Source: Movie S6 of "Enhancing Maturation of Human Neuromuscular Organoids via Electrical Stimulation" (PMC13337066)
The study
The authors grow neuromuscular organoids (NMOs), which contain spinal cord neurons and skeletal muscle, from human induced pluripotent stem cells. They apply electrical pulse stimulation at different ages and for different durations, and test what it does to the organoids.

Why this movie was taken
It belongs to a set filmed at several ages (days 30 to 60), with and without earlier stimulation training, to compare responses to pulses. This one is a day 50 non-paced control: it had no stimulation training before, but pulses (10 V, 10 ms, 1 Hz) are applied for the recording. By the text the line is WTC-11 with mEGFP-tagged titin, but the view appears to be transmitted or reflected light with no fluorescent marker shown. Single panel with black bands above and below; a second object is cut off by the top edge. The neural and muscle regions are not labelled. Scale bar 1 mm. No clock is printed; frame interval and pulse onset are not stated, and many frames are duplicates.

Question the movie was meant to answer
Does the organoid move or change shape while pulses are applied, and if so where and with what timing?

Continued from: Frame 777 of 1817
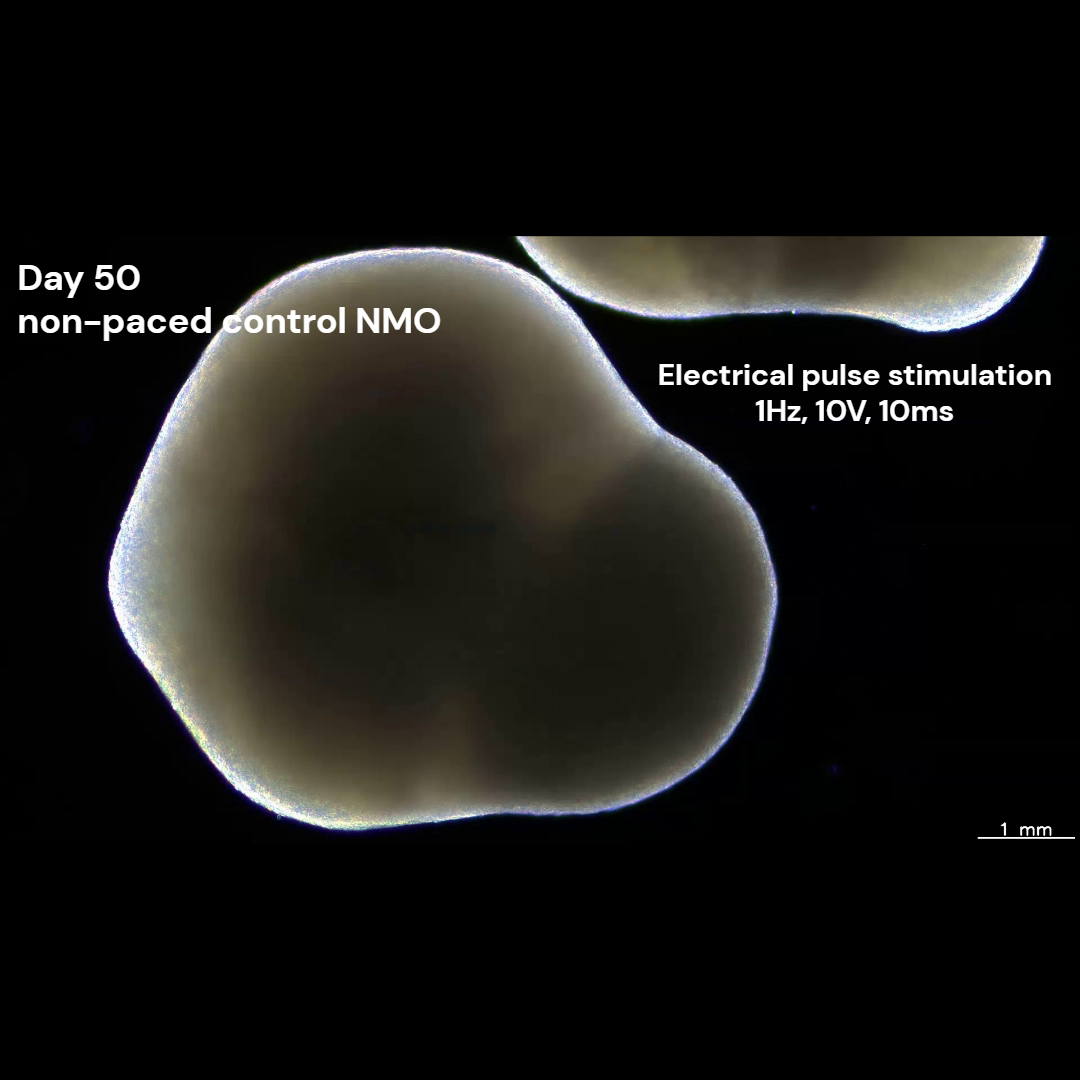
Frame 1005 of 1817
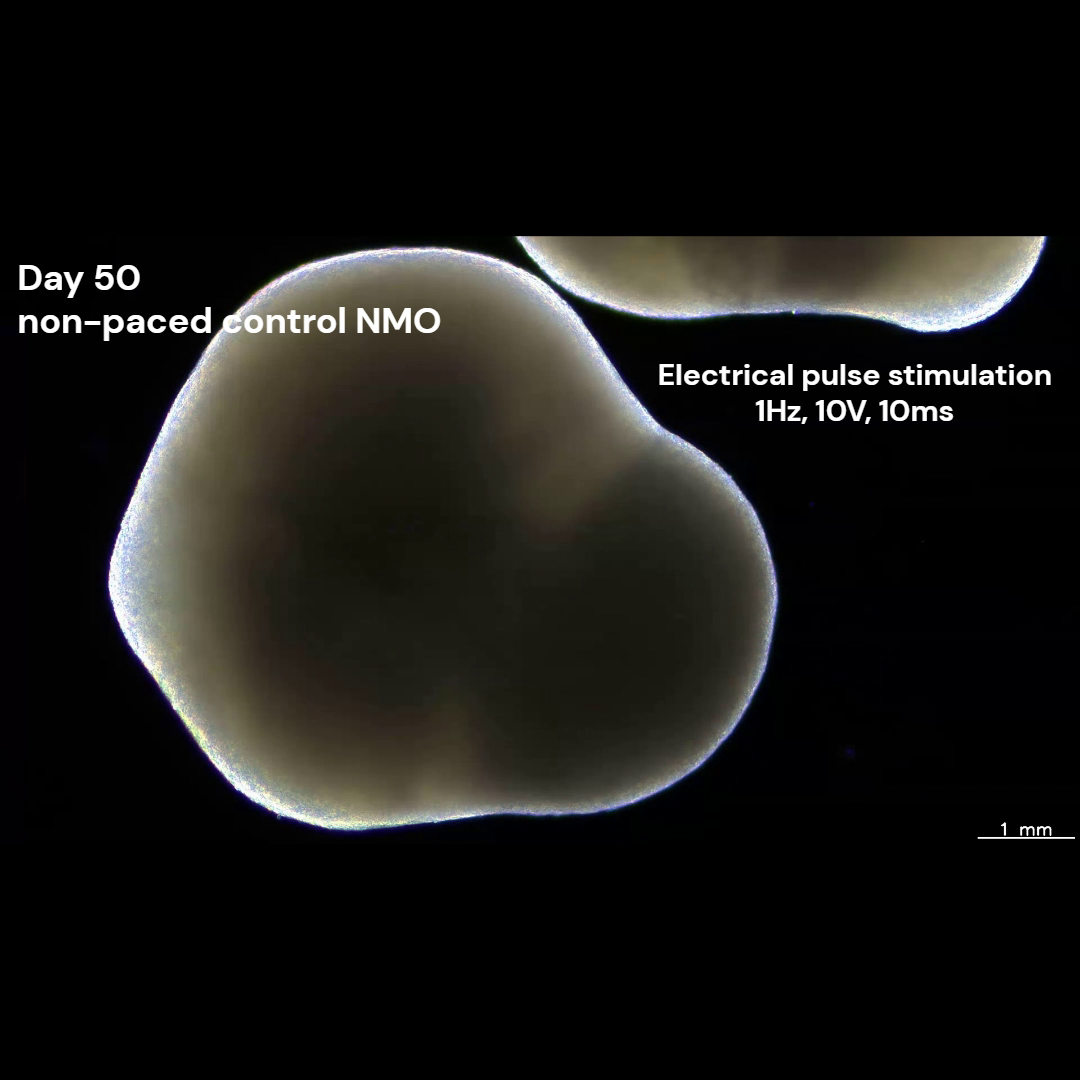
The organoid's muscle goes on twitching with the pulses, more weakly than at first. The smaller lobe's upper flank still pulls in about every 30 frames, now by some 8 µm, and its underside swings outward in exchange. The main body's far margin moves by only a couple of micrometres at the same rhythm, so the contraction remains concentrated in or near the lobe.

The standing pull of the upper flank continues to ease, averaging about 16 µm from rest, and the underside bulge falls to about 20 µm. Repeated activation can strengthen later twitches in skeletal muscle through myosin phosphorylation, but no such growth appears here. Every pulse still gets a response, so the decline is not simple loss of excitability. Reduced calcium release per pulse, fewer fibres recruited, or a slackened tissue load would all fit.

The lack of progressive contracture gives no sign that pulses are overloading fibres with calcium. The tip recovers from one slow inward tug of nearly 20 µm near frame 789, again outside the pulse rhythm, which could reflect local spontaneous activity or shifting load.

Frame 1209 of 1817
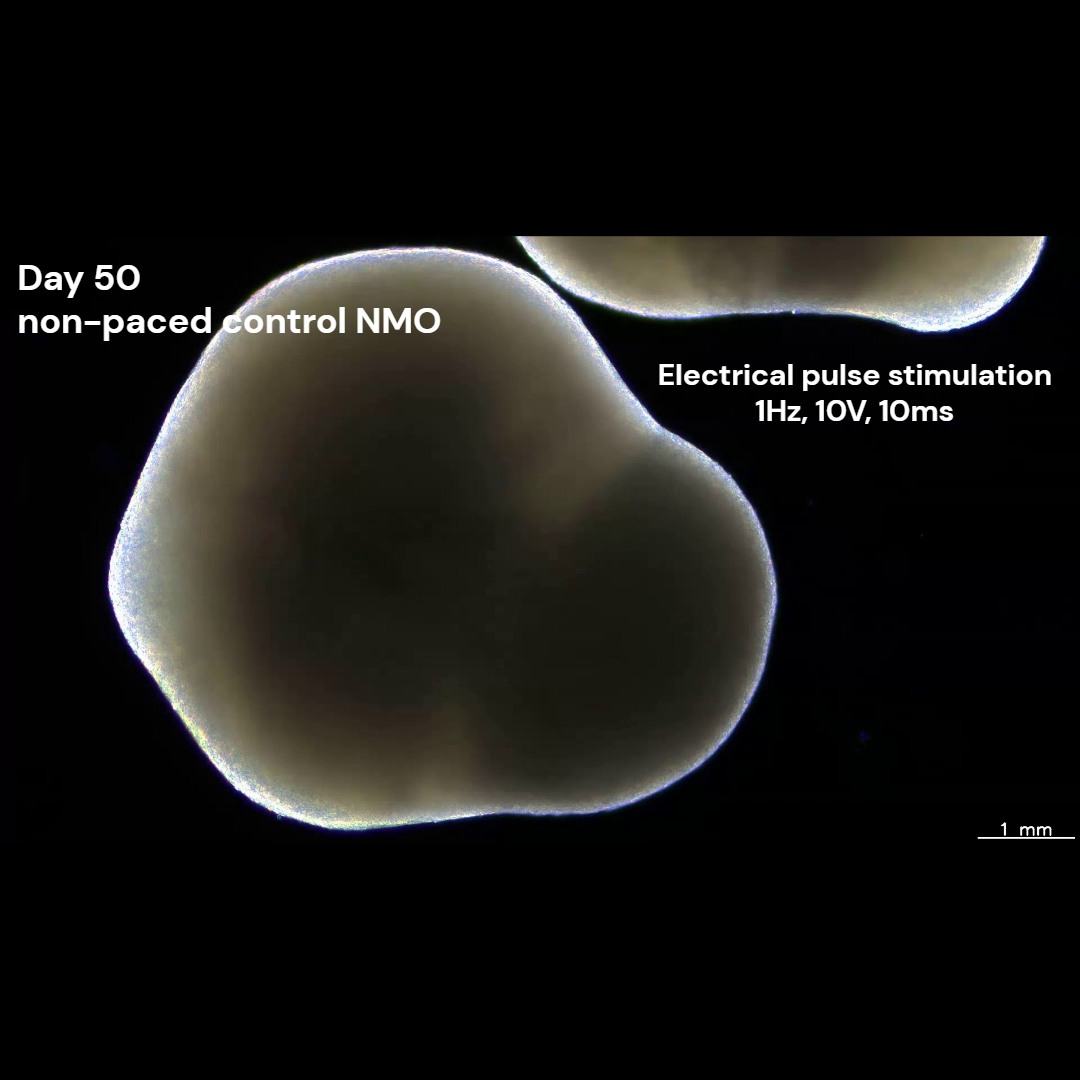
The organoid has settled into small, regular twitches. The smaller lobe's upper flank makes seven inward strokes, about 30 frames apart and 8 to 10 µm each, so excitation is following every pulse without dropped beats. The underside still moves the other way, though less.

The standing pull has nearly levelled off, with the upper flank averaging about 13 µm from rest. After the strong opening response, the muscle now seems to release and recover similar amounts of calcium with each pulse, giving steady beats over a small residual tension or a small lasting deformation of the tissue. Outline alone cannot separate those two.

A particle farther out in the medium creeps about 0.2 mm away from the tissue in one direction. Strokes of a few micrometres are too small to overcome slow convection or settling at that distance, so its steady path does not argue against the beating at the lobe.

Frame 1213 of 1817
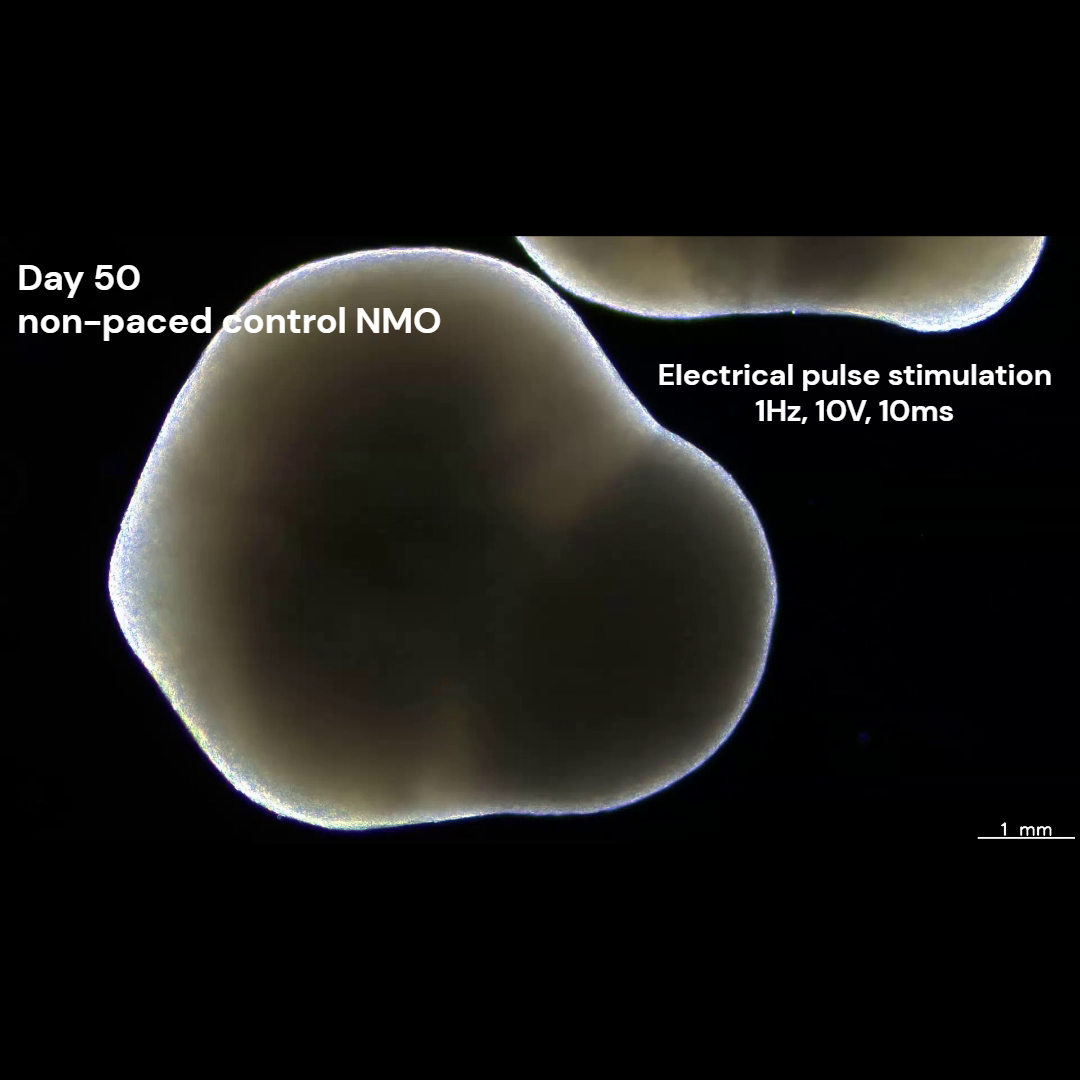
The organoid's muscle is relaxing between twitches over these closely spaced frames. The smaller lobe's upper flank eases outward by about 3 µm, part of the slow return that follows its last inward stroke some dozen frames earlier. That amount is small and would mean little alone, but it falls at the right phase of the 30-frame rhythm. The underside barely changes, and the neighbouring tissue keeps its position.

The paler bands inside the mass change slightly in shading without moving, which fits compression better than fibre shortening. These frames therefore show a relaxing phase between pulses, with no new contraction.

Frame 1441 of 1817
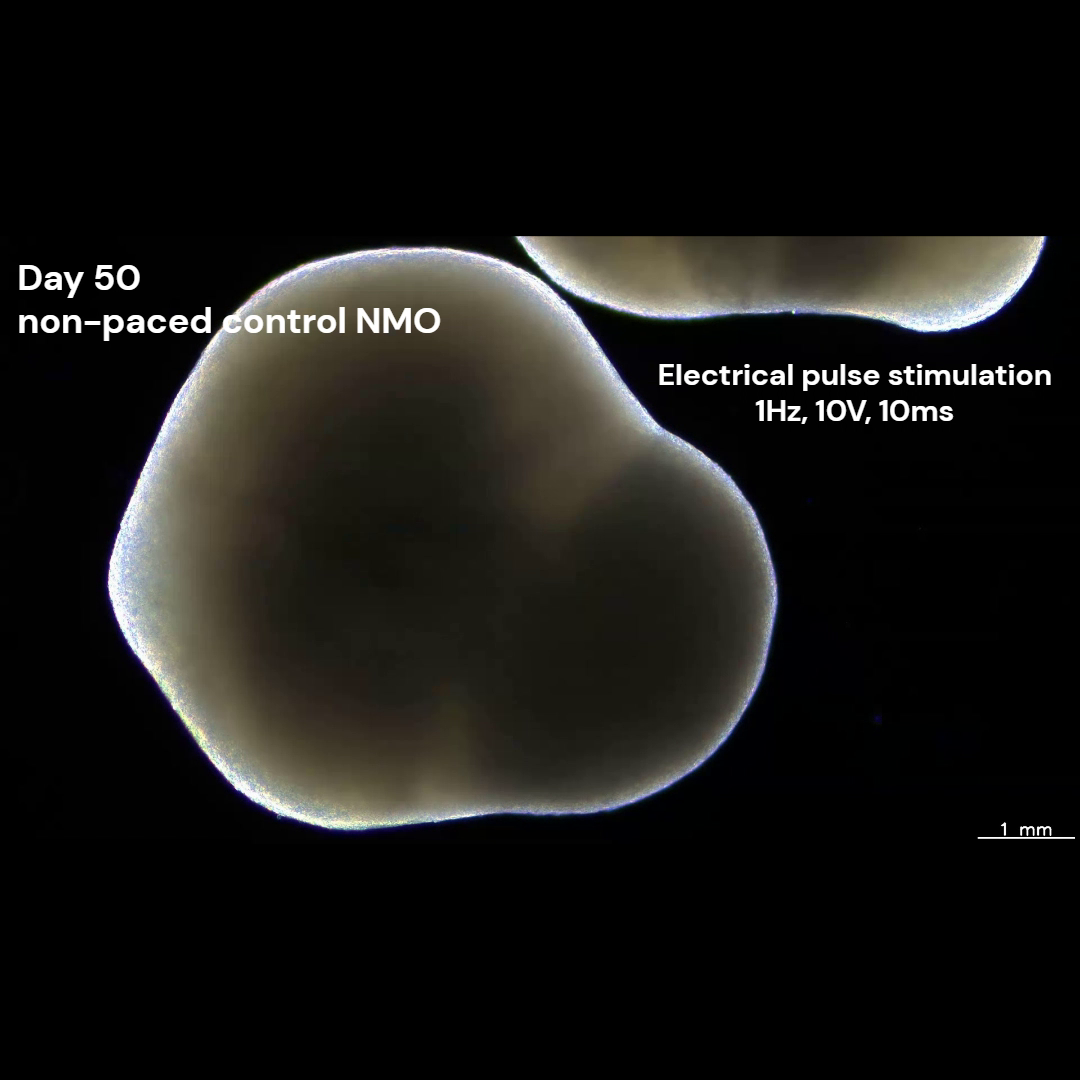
The organoid's muscle still responds to each pulse. Eight inward strokes of the smaller lobe's upper flank recur about every 30 frames, at 7 to 8 µm, roughly half the size of the early beats. Their shape is unchanged, fast in and slow out. Much of the drop came early, and the beats have since been fairly steady, so this looks more like adaptation than progressive fatigue.

The standing pull is at its weakest, with the upper flank averaging only about 9 µm from rest. Most of the opening contraction has therefore relaxed even though pacing is labelled throughout. Fibres may have shifted to a lower calcium load per pulse, or the synapses feeding them may have depressed after the first pulses; stretching of the surrounding tissue would have a similar effect.

Beating stays local to the lobe, with only faint movement of the main body. Muscle may be concentrated there, or the dense main body may simply be too stiff to show its own twitches. Calcium recording during the pulses would separate these.

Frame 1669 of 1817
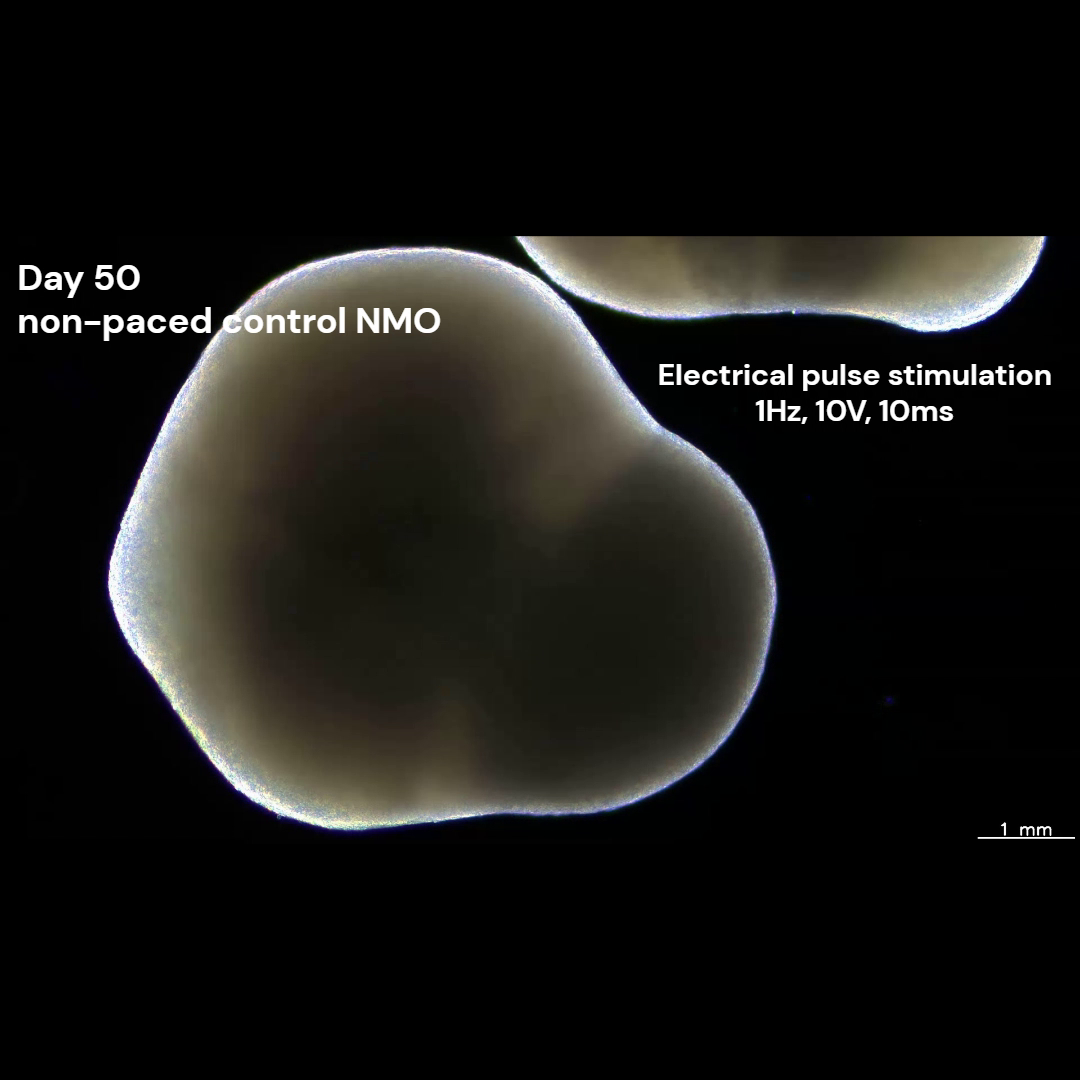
The organoid keeps twitching late in labelled pacing, and its standing contraction begins to rise again slightly. The smaller lobe's upper flank still strokes inward about every 30 frames, by about 7 µm, while its average position moves from about 9 to 16 µm inside rest. The beats themselves do not grow.

The muscle is therefore neither failing nor gaining twitch strength. A slow return of inward pull could mean that relaxation between pulses is becoming less complete, or that more fibres hold a low tension, but slow settling of the lobe would look similar. The change is only several micrometres, far below the opening contraction, so it is not a marked contracture.

Fatigue has not abolished the response: single twitches once per second are a light load for skeletal muscle in general. The lobe's tip also drifts inward and back twice, outside the pulse rhythm. The neighbouring tissue's visible edge moves by well under a micrometre with the beat, so it may respond very weakly or merely be rocked by the fluid.

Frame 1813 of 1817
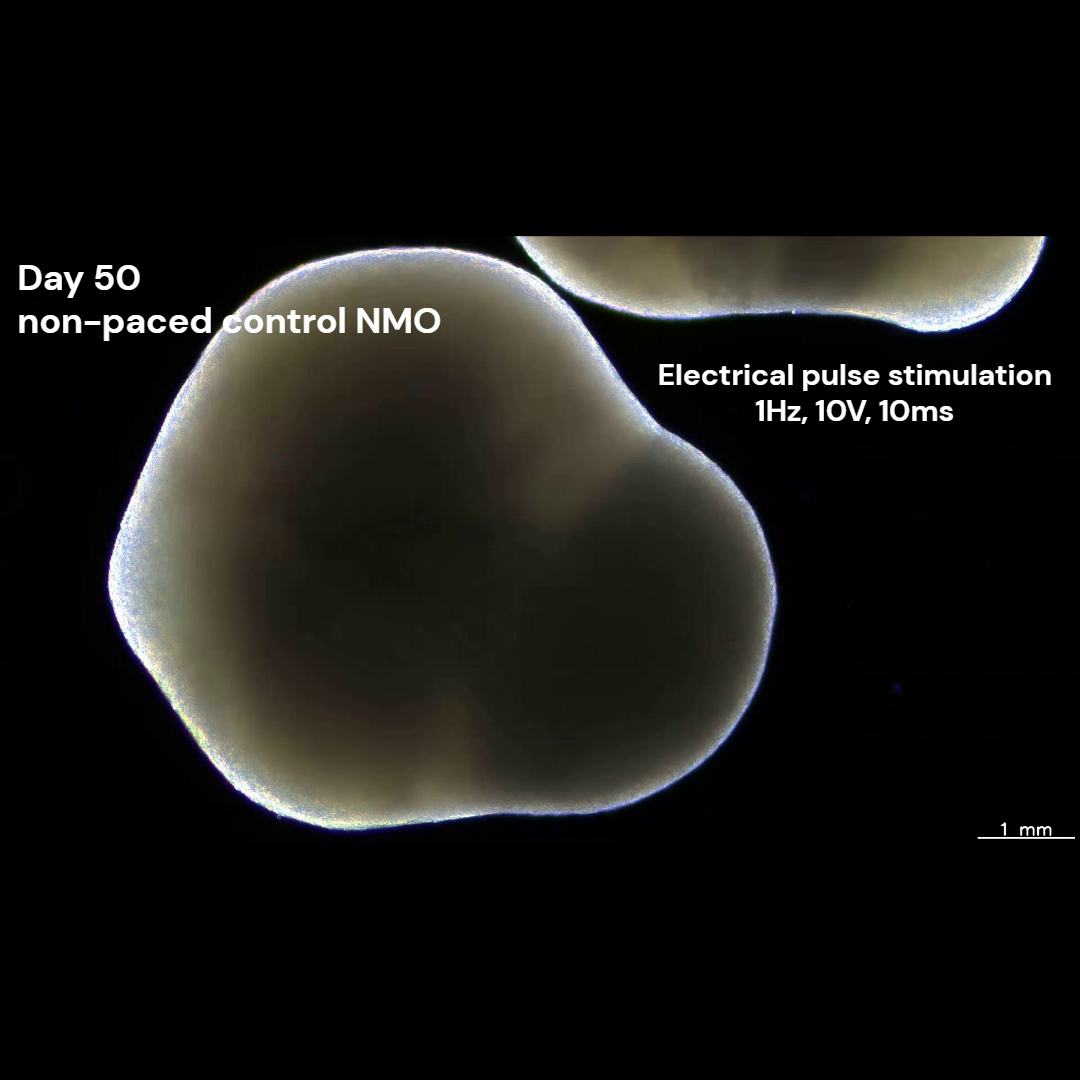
The organoid is still beating with the pulses near the end of the recording. Five more inward strokes of the smaller lobe's upper flank, about 7 µm each and roughly 30 frames apart, continue the same quick pull and slow release. The standing pull has crept up to about 20 µm, while the underside bulge stays near 12 µm.

This untrained day 50 tissue therefore does move with the pulses. The response sits mainly in the smaller lobe, beside the upper cleft and along the underside, and began with a much larger contraction when the label appeared. Pulses excite muscle, either directly or through motor axons, but the lasting twitch is only a small fraction of the organoid's 7 mm width.

Weak movement at the surface fits fibres that are few, immature or poorly aligned, working against a large soft load. Outline alone cannot separate those, and without a curare test on this organoid it cannot tell whether the signal passes through neuromuscular junctions.

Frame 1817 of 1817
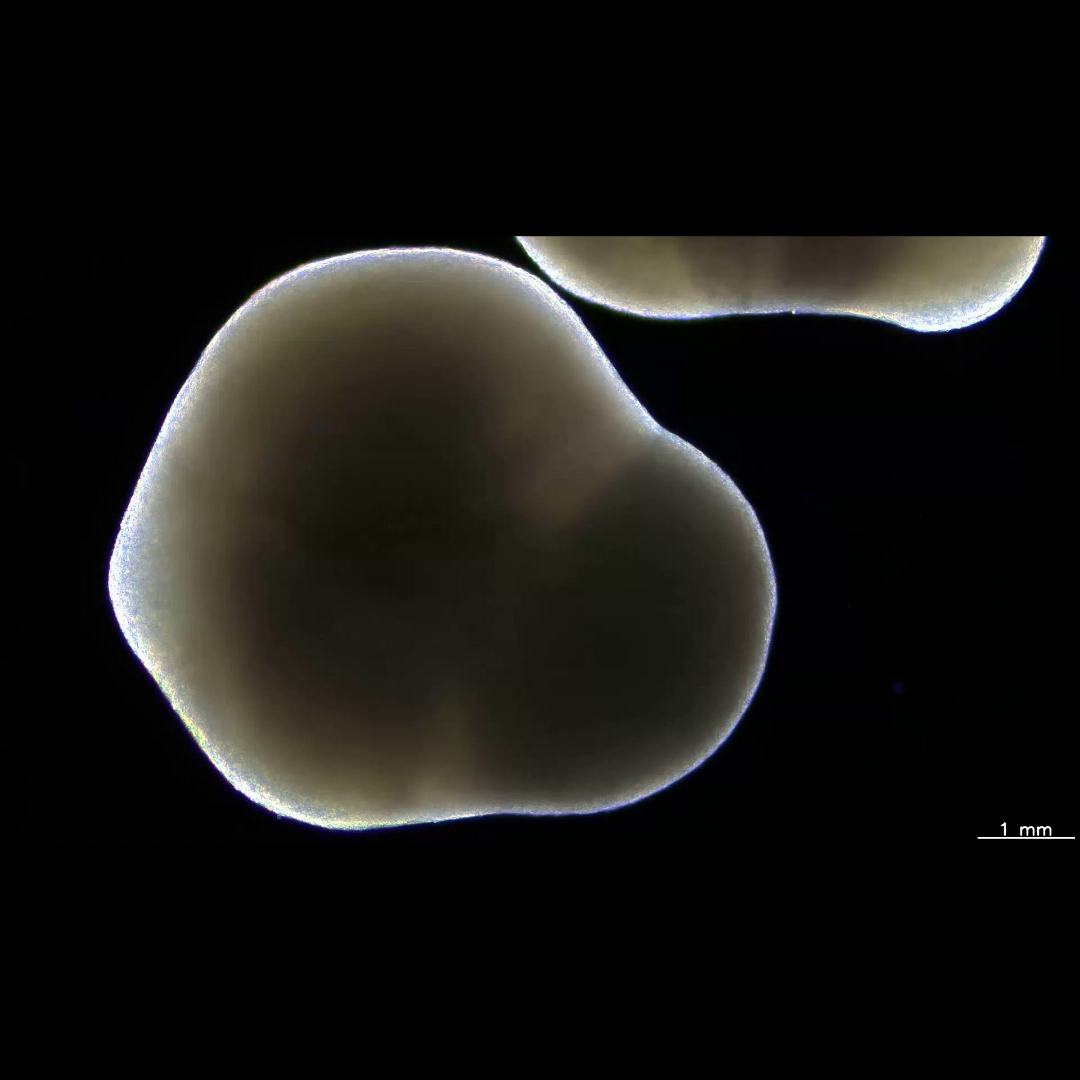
The organoid's muscle is probably between twitches in these last few frames: the smaller lobe's upper flank eases outward by about 2 µm, in line with the slow relaxation after its last stroke, with no new contraction.

The stimulation label and the sample title vanish together just before the final frame, so this more likely ends the captions than shows that pulses stopped. The upper flank still lies about 20 µm inside its first position and the underside about 11 µm outside it. The lobe has therefore not returned to rest. Too few frames follow to test whether muscle tension holds that shape or the tissue has been left slightly deformed.

The overall reading is of untrained day 50 muscle that follows 1 Hz pulses with small twitches. Whether pulses act on the muscle membrane or through motor axons remains to be tested.

